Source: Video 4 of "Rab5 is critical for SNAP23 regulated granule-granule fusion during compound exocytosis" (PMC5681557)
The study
The authors use RBL-2H3 cells (a rat mast cell line), sensitised with IgE and triggered with antigen (DNP-HSA), to test what the small GTPase Rab5 and the SNARE protein SNAP23 do in the release of secretory granules.

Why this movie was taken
It is the live-imaging condition in which cells express constitutively active Rab5A tagged with mStr (red), which is known from earlier work to give enlarged granules, together with extra HA-tagged wild-type SNAP23 (not fluorescent, so not visible). A companion movie shows active Rab5A without added SNAP23. Cells were loaded for 48 h with FITC-dextran (green), which is taken into the granules; FITC is quenched at acidic granule pH and brightens when the pH rises, as when a granule opens to the outside. Single merged view, Zeiss LSM 800 confocal, images every 5 s, antigen added at t=0. No clock or scale bar is seen in the frames supplied; many file frames are repeats, so total duration is unsure.

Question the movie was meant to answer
After antigen, when and where does green fluorescence change in these cells, how large and long-lasting are the changes, and where is the red signal relative to them?

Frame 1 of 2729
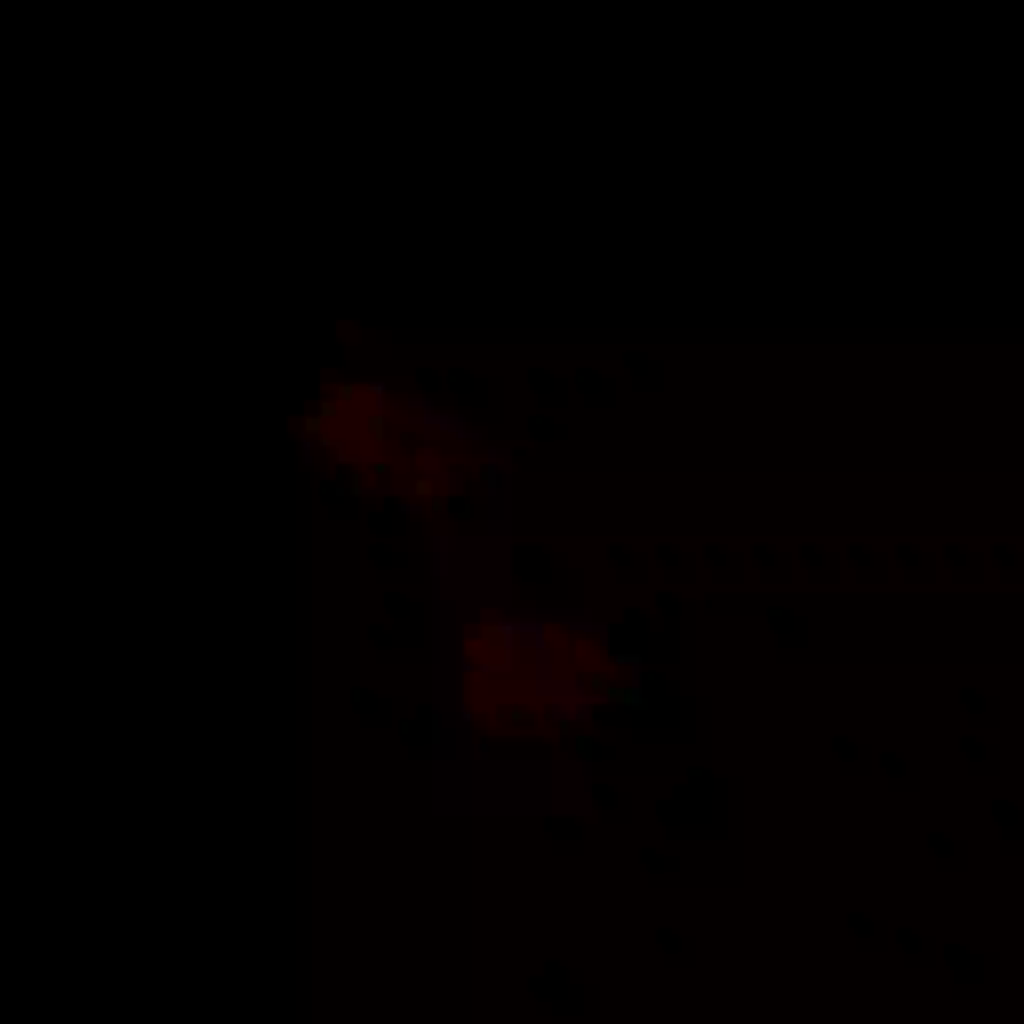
These mast cells are sensitised and waiting: their FITC-dextran is almost entirely dark, as expected if the granules are still closed and acidic. Secretory granules in RBL-2H3 cells are lysosome-like compartments, kept acidic by a proton pump and packed with mediators. IgE sits on the FcεRI receptors, and DNP-HSA crosslinks it, which in mast cells generally raises calcium and drives SNARE-mediated fusion. SNAP23 supplies the plasma-membrane side of that SNARE complex. When a fusion pore opens, protons escape and the dextran brightens. The signal fades if dextran is released or the pore closes and the granule reacidifies.

Active Rab5A, locked in its GTP form, is known to enlarge granules, probably by promoting fusion between them. The experiment asks how such granules discharge when extra SNAP23, invisible here, is available: singly and briefly, or as large, lasting openings.

At present two cells, or small groups, show weak mStr-Rab5A in patchy bodies, with barely a trace of FITC within or beside them. The Rab5A signal is too faint and blocky to resolve granule membranes, so enlargement cannot be judged yet. Low FITC could also partly reflect poor loading or the dim opening image; later brightening would show that dextran was there.

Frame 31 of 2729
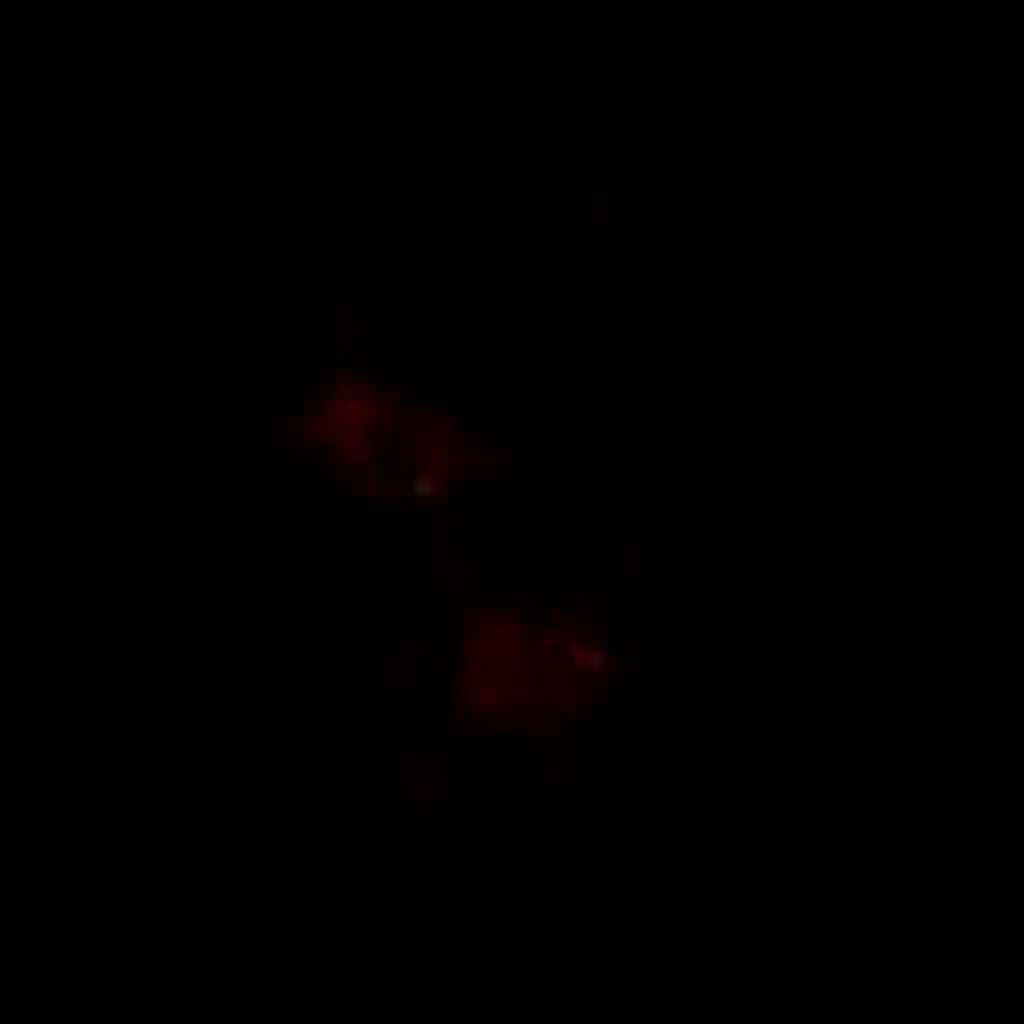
The cells still hold nearly all their dextran dark, so no widespread granule opening has begun. One small FITC spot now stands out at the margin of one cell, beside mStr-Rab5A signal. It lies where a trace was already present, and it emerges as the whole picture sharpens from a blocky start, so I would not call it an antigen-triggered fusion. It could be a compartment less acidic than its neighbours, such as an endosome or immature granule, or a granule already open to the outside. Abrupt brightening or fading there would favour a fusion pore.

Rab5A now looks unevenly distributed: it surrounds a darker region in the cell with the FITC spot and concentrates in a small patch near the tip of the other cell. Active Rab5A normally sits on endosomal membranes, so the patch is probably clustered endosomes or granules. The dark region could be the nucleus or a large vacuole; without a visible limiting membrane, it is not evidence of an enlarged granule.

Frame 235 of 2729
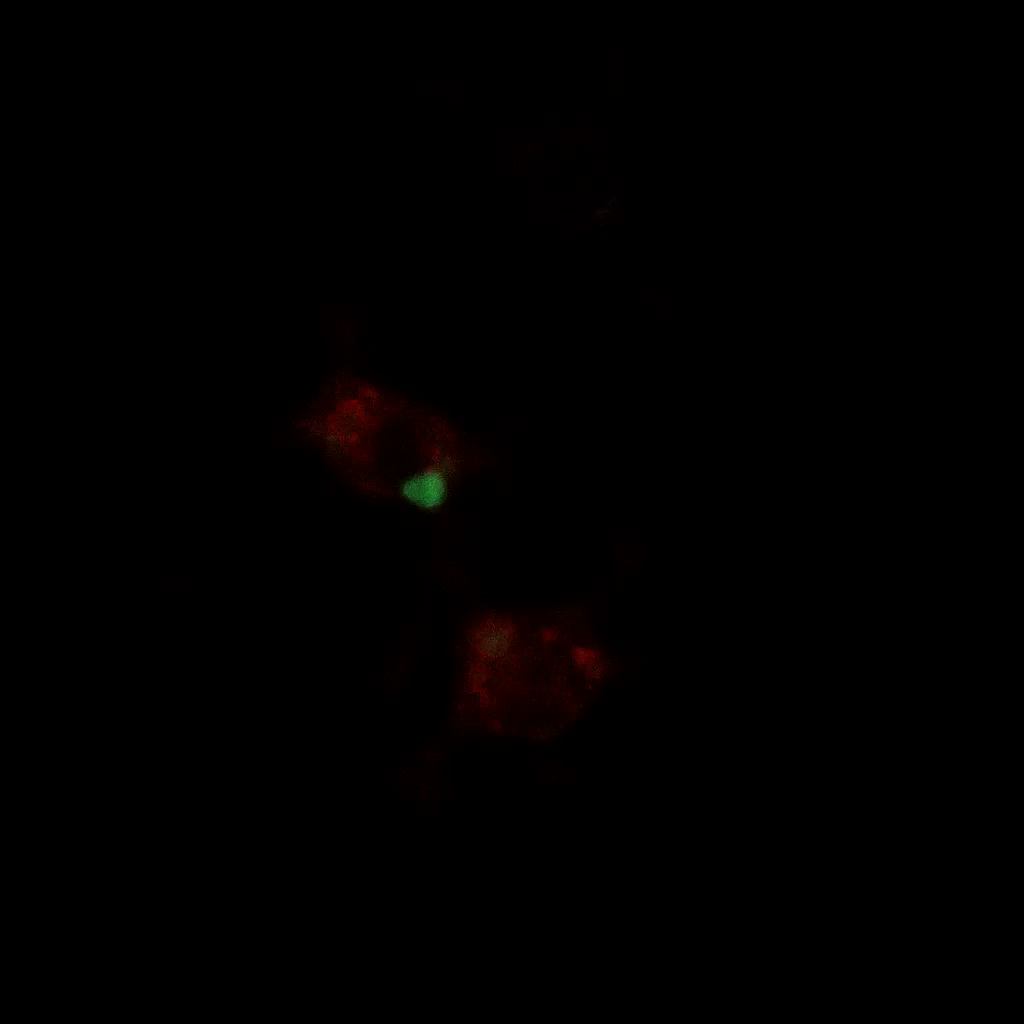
A large dextran-filled compartment in the upper cell has abruptly lost its acidity, most likely because a fusion pore opened to the outside and let protons escape. FITC stayed dim at the earlier marginal spot, then jumped about eightfold late in this interval. That weakens my suggestion that this granule was already open, since an open granule would have little quenching left to lose. The lit body spans roughly a fifth of the cell's length, suggesting an enlarged granule or several fused before or during opening. It is still filled, so the dextran has not yet dispersed. Rab5A had been concentrated over the dim spot, so the granule that opened probably carried it. The lit body keeps only a weak, uneven Rab5A signal and no clear rim, perhaps because the label was displaced or spread over a swelling membrane.

The lower cell behaves differently: a rounded, Rab5A-overlapping region gains FITC slowly and faintly, perhaps through partial alkalinisation or drift into focus, so I would not call it fusion. The upper cell's dark central region stays free of FITC and is probably its nucleus.

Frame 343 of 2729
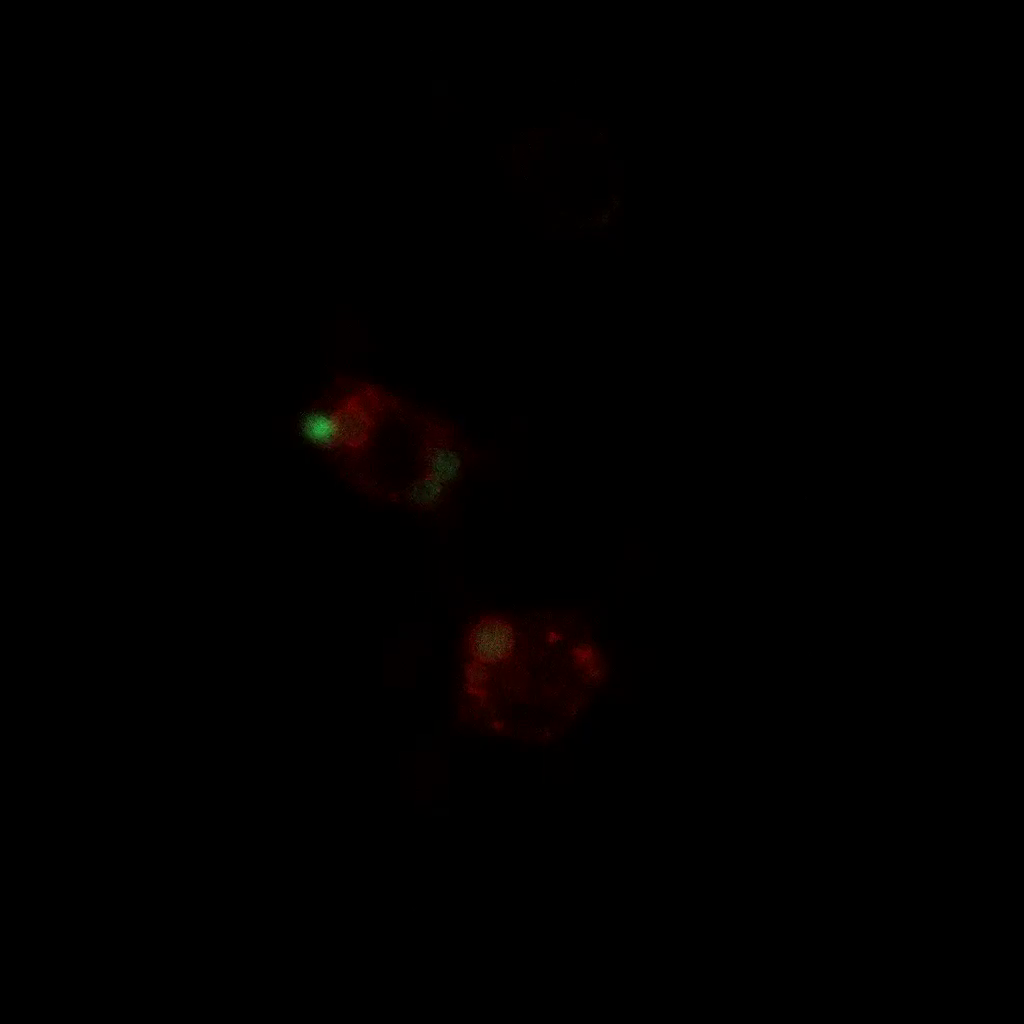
The upper mast cell is discharging its granules one after another at separate sites. The first opened granule lost most of its FITC early in the interval. A rounded compartment directly beside it then brightened and faded in turn, leaving two dim, touching bodies. Later a third spot lit abruptly at the cell's opposite tip, and it is still bright. These flashes fit fusion pores letting protons escape. The fading could be dextran release or reacidification after the pore closes, and the residue suggests incomplete emptying. The neighbouring pair could be sequential compound exocytosis, the second granule fusing into the first, but two independent openings would look similar.

Active Rab5A forms no clear rim on the flashing bodies, though a Rab5A-ringed compartment lies just inside the tip event. In the lower cell, Rab5A now outlines a large, round, faintly FITC-filled compartment, good evidence of enlargement. Its gradual brightening and sharpening still fit partial alkalinisation or focus drift better than fusion.

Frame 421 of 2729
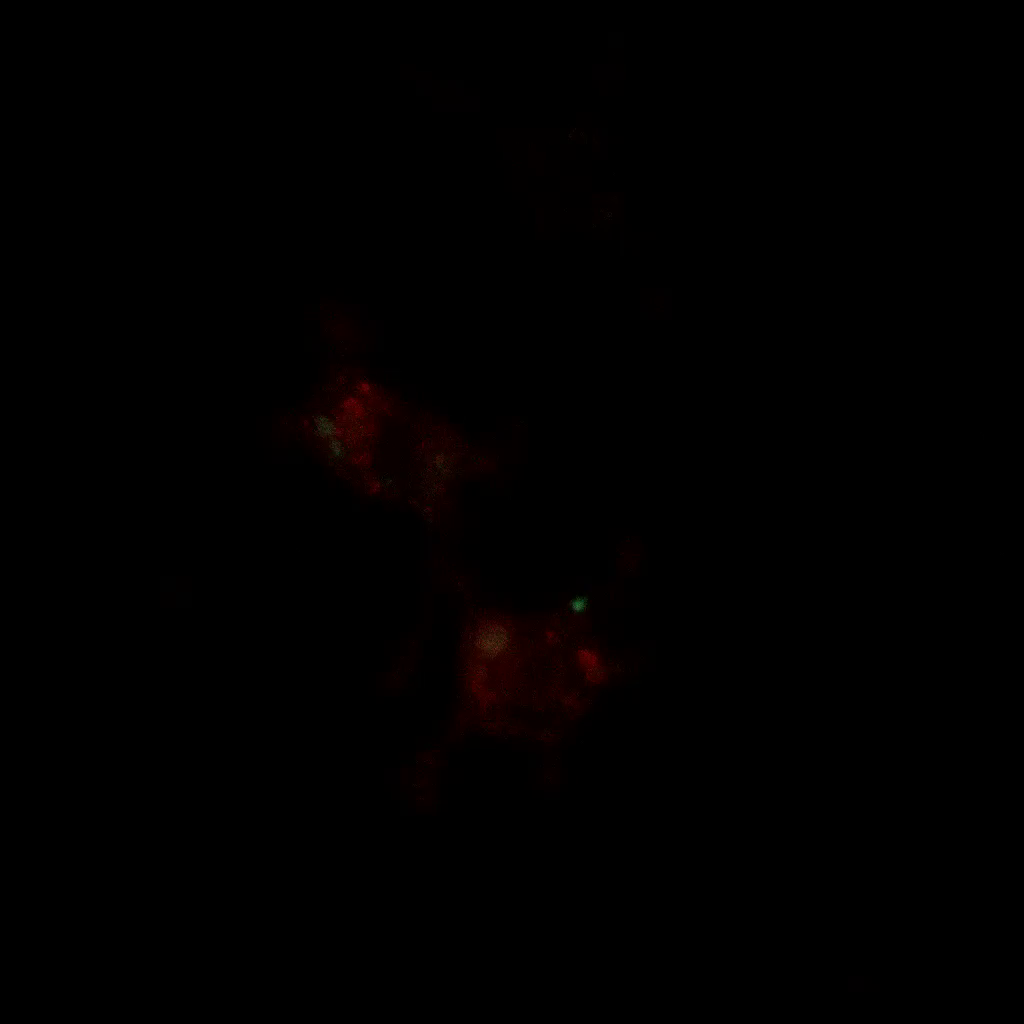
The upper mast cell's tip granule held its raised pH for about half this interval, then lost most of its FITC over the next two sampled steps. Neighbouring structures stayed sharp through that decline, so it is probably real emptying or reacidification. The Rab5A-ringed compartment just inside never flashed, so fusion did not visibly spread inward. At the opposite end, the two touching remnants blurred into one dim body, the smaller fading first; this could be a merger or simply unequal loss.

The last step needs caution: both cells change appearance together and thin processes emerge, suggesting the focal plane shifted, probably toward the substrate. The lower cell's large Rab5A-lined compartment had been steady, so its shrinkage and lost rim are probably optical, and it has probably not discharged. A small, bright FITC spot without a Rab5A rim now sits at that cell's margin. It may be its first fusion event, or an already open granule brought into focus.

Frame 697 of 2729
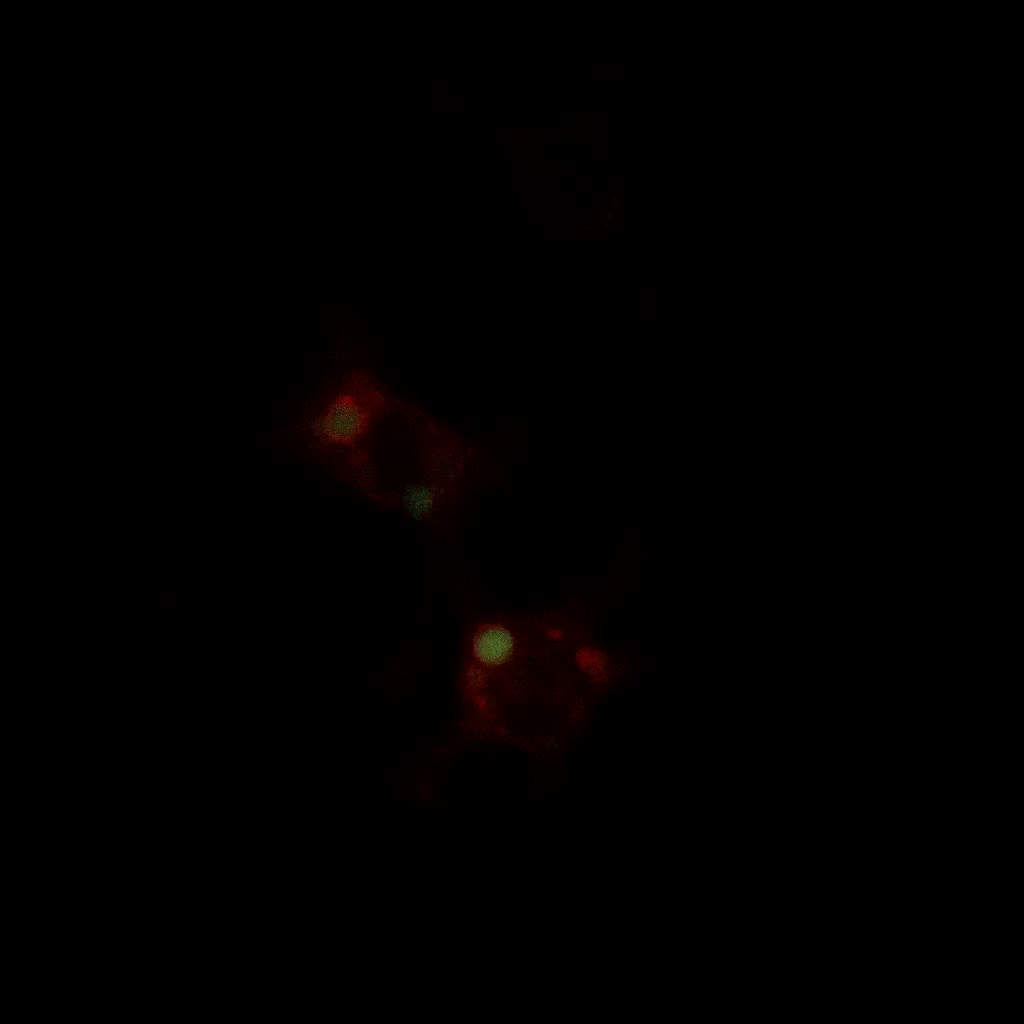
The lower mast cell's large Rab5A-lined compartment has lost much of its acidity without discharging. Its FITC begins rising slightly before the thin processes drop out of focus, then jumps as the focal plane apparently returns to mid-cell. Its Rab5A rim reappears too, supporting my view that the earlier shrinkage was optical. With Rab5A back near its former strength, the lumen is about twice as bright as when last in focus, and still filled. That fits a narrow, lasting pore that lets protons out but holds dextran, or failed proton pumping in a closed granule. The upper cell's Rab5A-ringed compartment at its end, almost dark before, follows the same course and returns to focus more than twice as bright.

The lower cell's small marginal spot fades and vanishes, then switches on abruptly twice more at the same place, never as brightly as at first. A reopening pore fits, though successive granules could look alike.

The upper cell's margin beside the nucleus lights and fades several times, suggesting a reused release site; the granule next to it relights faintly once. A brief distant signal travels straight across the field, so it is a drifting particle and not exocytosis.

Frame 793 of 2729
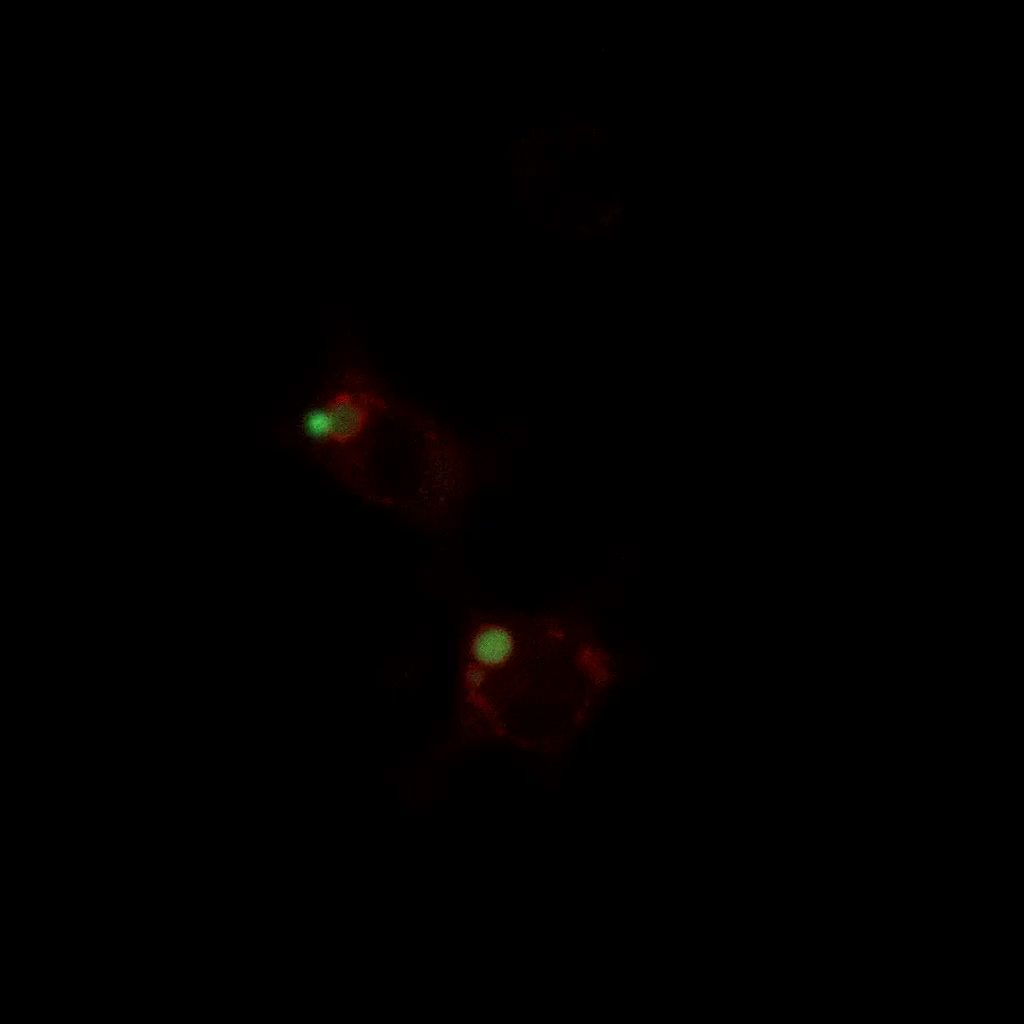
The upper mast cell finishes one discharge beside its nucleus and starts another at its end. The marginal granule loses its remaining FITC over several steps and is gone by mid-interval. Such a graded loss suits slow dextran escape or reacidification, and the stable surroundings argue against a focus shift.

A small body then lights abruptly just outside the Rab5A-ringed compartment, far brighter than it and without a Rab5A rim of its own. A faint spot there shortly before had subsided, perhaps a pore that flickered before opening widely, though another granule could explain it. The ringed compartment stays dim, so although the two touch, their lumens probably do not communicate freely; this is not yet compound exocytosis.

The lower cell's large Rab5A-lined compartment keeps its size and brightens by about a third, so it is still retaining dextran while its pH probably keeps rising. A smaller, partly Rab5A-bordered compartment below it gains faint FITC, perhaps mildly alkalinising too; nothing shows the two have fused.

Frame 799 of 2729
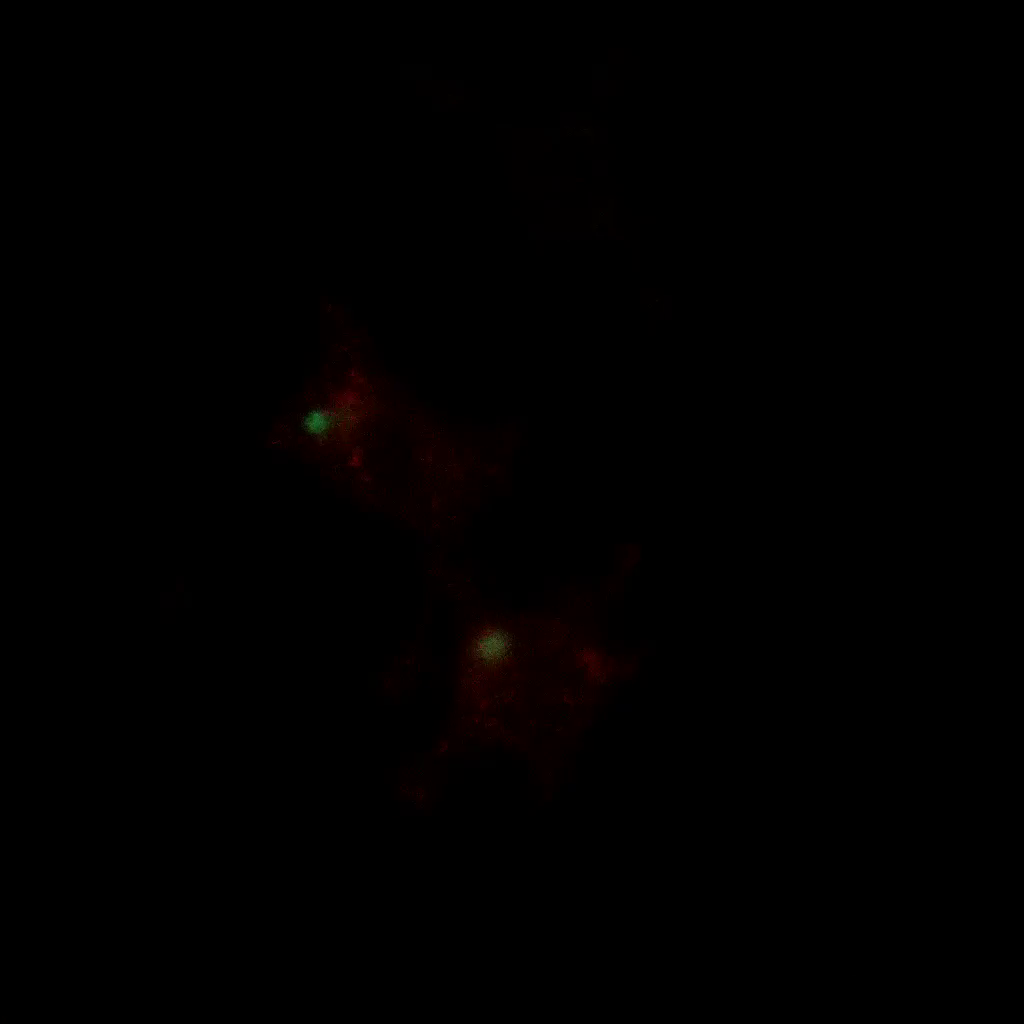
Neither mast cell can be said to have discharged here; the focal plane has most likely slipped toward the substrate again. Both cells change together: Rab5A dims and loses its outlines, the dark nuclear regions fill in, and thin processes come into view, much as in the earlier shift. The lower cell's large compartment therefore looks smaller, fainter and rimless, probably because the section now grazes the edge of a rounded body rather than its middle. Its lumen still holds alkalinised dextran, so a full, rapid release is unlikely, though a small loss could be hidden. The smaller compartment below it disappears at the first step, too early and too much in line with the shift to call reacidification.

The upper cell's end granule stays lit throughout, so its raised pH outlasts the initial flash. It dims too, but a true decline cannot be separated from defocus. The Rab5A-ringed compartment beside it fades without flashing, so there is still no sign that the two lumens have joined.

